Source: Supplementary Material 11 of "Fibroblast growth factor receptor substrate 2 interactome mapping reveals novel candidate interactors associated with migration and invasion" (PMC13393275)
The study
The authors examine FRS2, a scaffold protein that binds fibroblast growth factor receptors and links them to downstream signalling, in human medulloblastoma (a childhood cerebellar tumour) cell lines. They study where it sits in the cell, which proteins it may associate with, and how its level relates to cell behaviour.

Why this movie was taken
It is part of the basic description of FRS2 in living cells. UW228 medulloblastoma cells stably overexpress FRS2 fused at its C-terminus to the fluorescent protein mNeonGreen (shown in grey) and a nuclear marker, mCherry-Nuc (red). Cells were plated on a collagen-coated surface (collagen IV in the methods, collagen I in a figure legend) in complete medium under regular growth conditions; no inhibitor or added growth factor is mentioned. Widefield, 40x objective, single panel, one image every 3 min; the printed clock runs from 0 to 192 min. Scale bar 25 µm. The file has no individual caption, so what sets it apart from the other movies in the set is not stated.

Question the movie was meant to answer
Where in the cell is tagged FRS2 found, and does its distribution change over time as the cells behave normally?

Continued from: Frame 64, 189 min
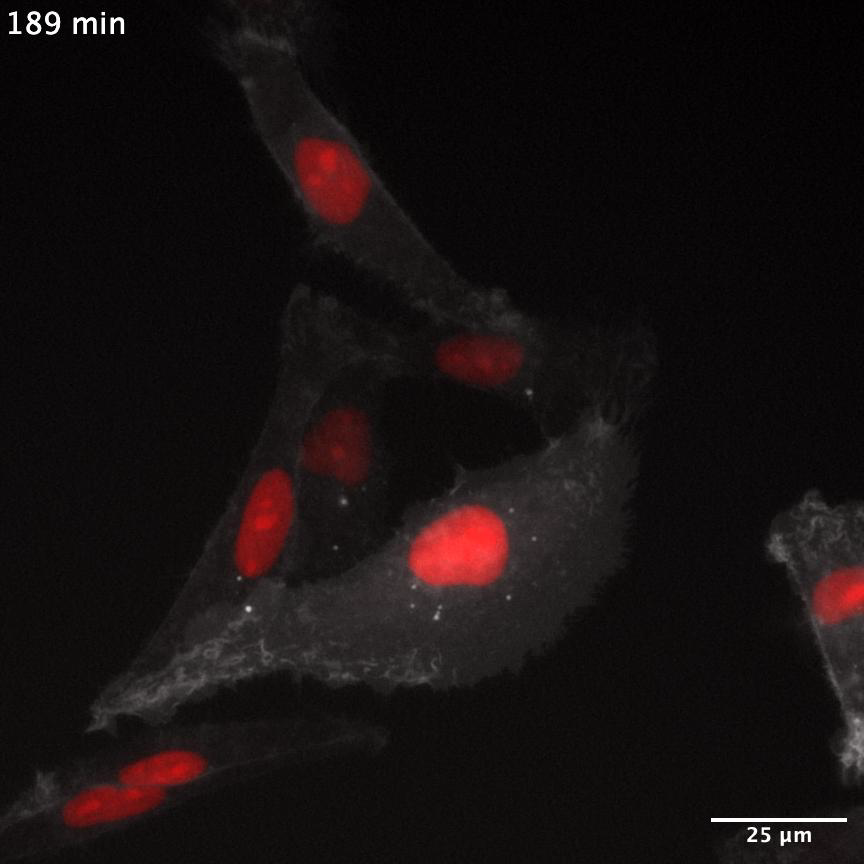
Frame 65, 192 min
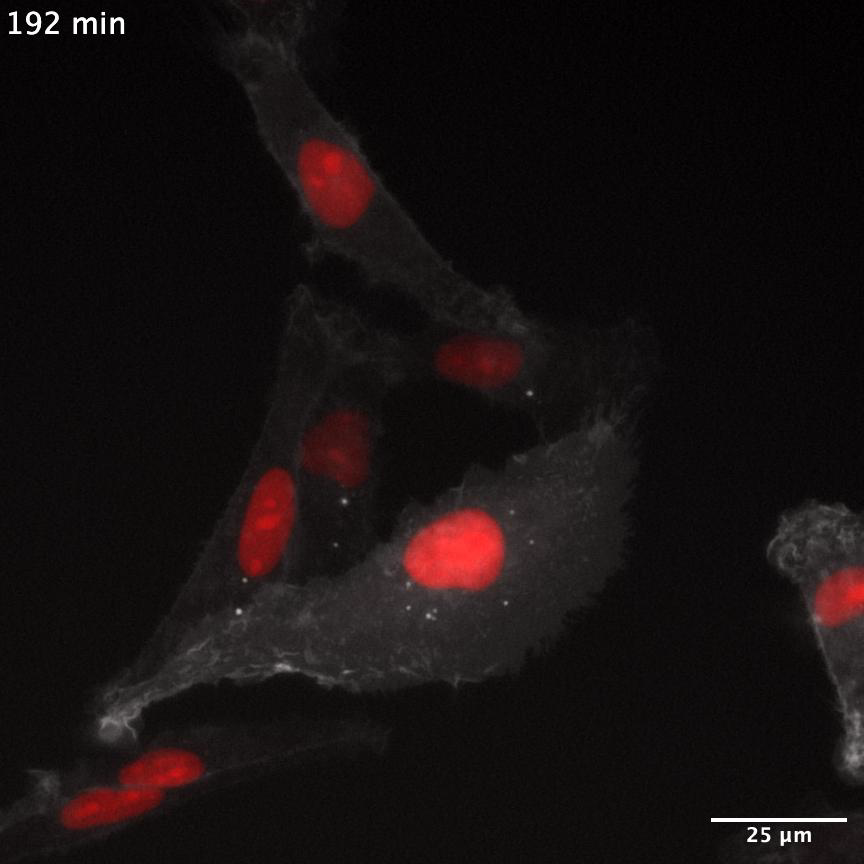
The large cell's newly flattened lamella is already folding up again, so that spread was another short phase of the process's cycle. Within 3 min the process narrows, its lower edge draws inward, and its tip gathers into a bright FRS2-lined knob. The ridges thin across the cell's lower side while a bright fold appears at the margin, probably as actomyosin pulls in membrane that adhesions no longer hold flat. Beside the nucleus, the inner edge pushes out a thin, jagged fringe. The nucleus and perinuclear puncta move about 1 µm further toward the process.

In the elongated neighbour, the brighter punctum moves about 2 µm while the other stays at the nuclear tip, again as independent vesicles would. The divided pair is unchanged, still split lengthwise by its FRS2 boundary with one nucleus on each side.

Over 192 min, tagged FRS2 stays mainly on surface membrane and mobile puncta. Its pattern changes with membrane shape, with no visible lasting shift between compartments; FRS2 signalling was not measured here.

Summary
FRS2 is an adaptor that, from other work, is lipid-anchored to membrane (PMC3250484) and links FGF receptors to RAS-MAPK signalling. Here, tagged FRS2 marks the surface of UW228 cells and puncta near their nuclei.

The large, bright cell continually remodels its edge. Its smooth lamella advances toward a neighbour by 45 min, narrows by 69 min, rebuilds by 93 min and withdraws by 114 min. Its upper arm shortens after 81 min, leaving probable retraction fibres, and its inner edge ruffles in bursts at about 75, 117 and 153–162 min. From about 69 min its nucleus moves some 12 µm toward the long process, fastest at the end, while that process's tip repeatedly folds and spreads. Actin assembly and actomyosin pulling probably drive this, but neither is labelled.

One cell finishes furrowing within 3 min. Its daughters separate and meet again by 18 min. Their FRS2 boundary is lost from view at about 36 min, returns by 45 min and, though faint at times, runs lengthwise between two oval nuclei from 150 min. mCherry-Nuc returns to nuclei by 45 min, showing restored import. Neighbouring nuclei also travel along their cells.

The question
Partly answered. FRS2 sits mainly on surface membrane, including the cleavage furrow, ruffles, thin fibres and contacts, with a smaller pool in mobile perinuclear puncta (0, 45 and 93 min). Its local pattern changes as membrane folds, spreads or retracts (93, 165 and 192 min), and the same two pools persist to the end; no lasting move between compartments is visible. The large cell's FRS2 signal falls by about a third over 192 min, but so does that of the bright cell at the field edge, and the dim elongated neighbour and cell-free background fall as well. Bleaching is therefore the likeliest cause, although the large cell also carries fewer ridges late on. Widefield imaging cannot separate enrichment from stacked membrane, overexpression may fill extra sites, and the puncta have no identifying marker. Signalling was not measured.

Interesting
1. The daughters meet again and their FRS2 boundary briefly disappears. One daughter sliding over the other would tilt the boundary out of view; furrow regression would make a binucleate cell. I strongly favour two cells, because the line returns within about 10 min, encloses one nucleus from 48 min and later separates the two nuclei along the pair's length. Whether abscission was complete is unknown. Confocal stacks with a membrane marker, or photobleaching one half's soluble mCherry-like tracer, would test continuity.

2. FRS2 puncta stay ahead of advancing nuclei in the upper and elongated neighbours, and paired puncta separate and rejoin. They could be endosomes or lysosomes near a leading centrosome. I am fairly confident they are mobile, but not of their identity. RAB5, RAB7, LAMP1 and centrosome markers, plus nocodazole, would test this.

3. The brightest cells, the large one and the one at the field edge, also ruffle most. FRS2 dose might promote ruffling, or folds might simply raise brightness. Confidence is low with so few cells. Inducible FRS2, a membrane-only mNeonGreen control and FGFR inhibition would separate these.

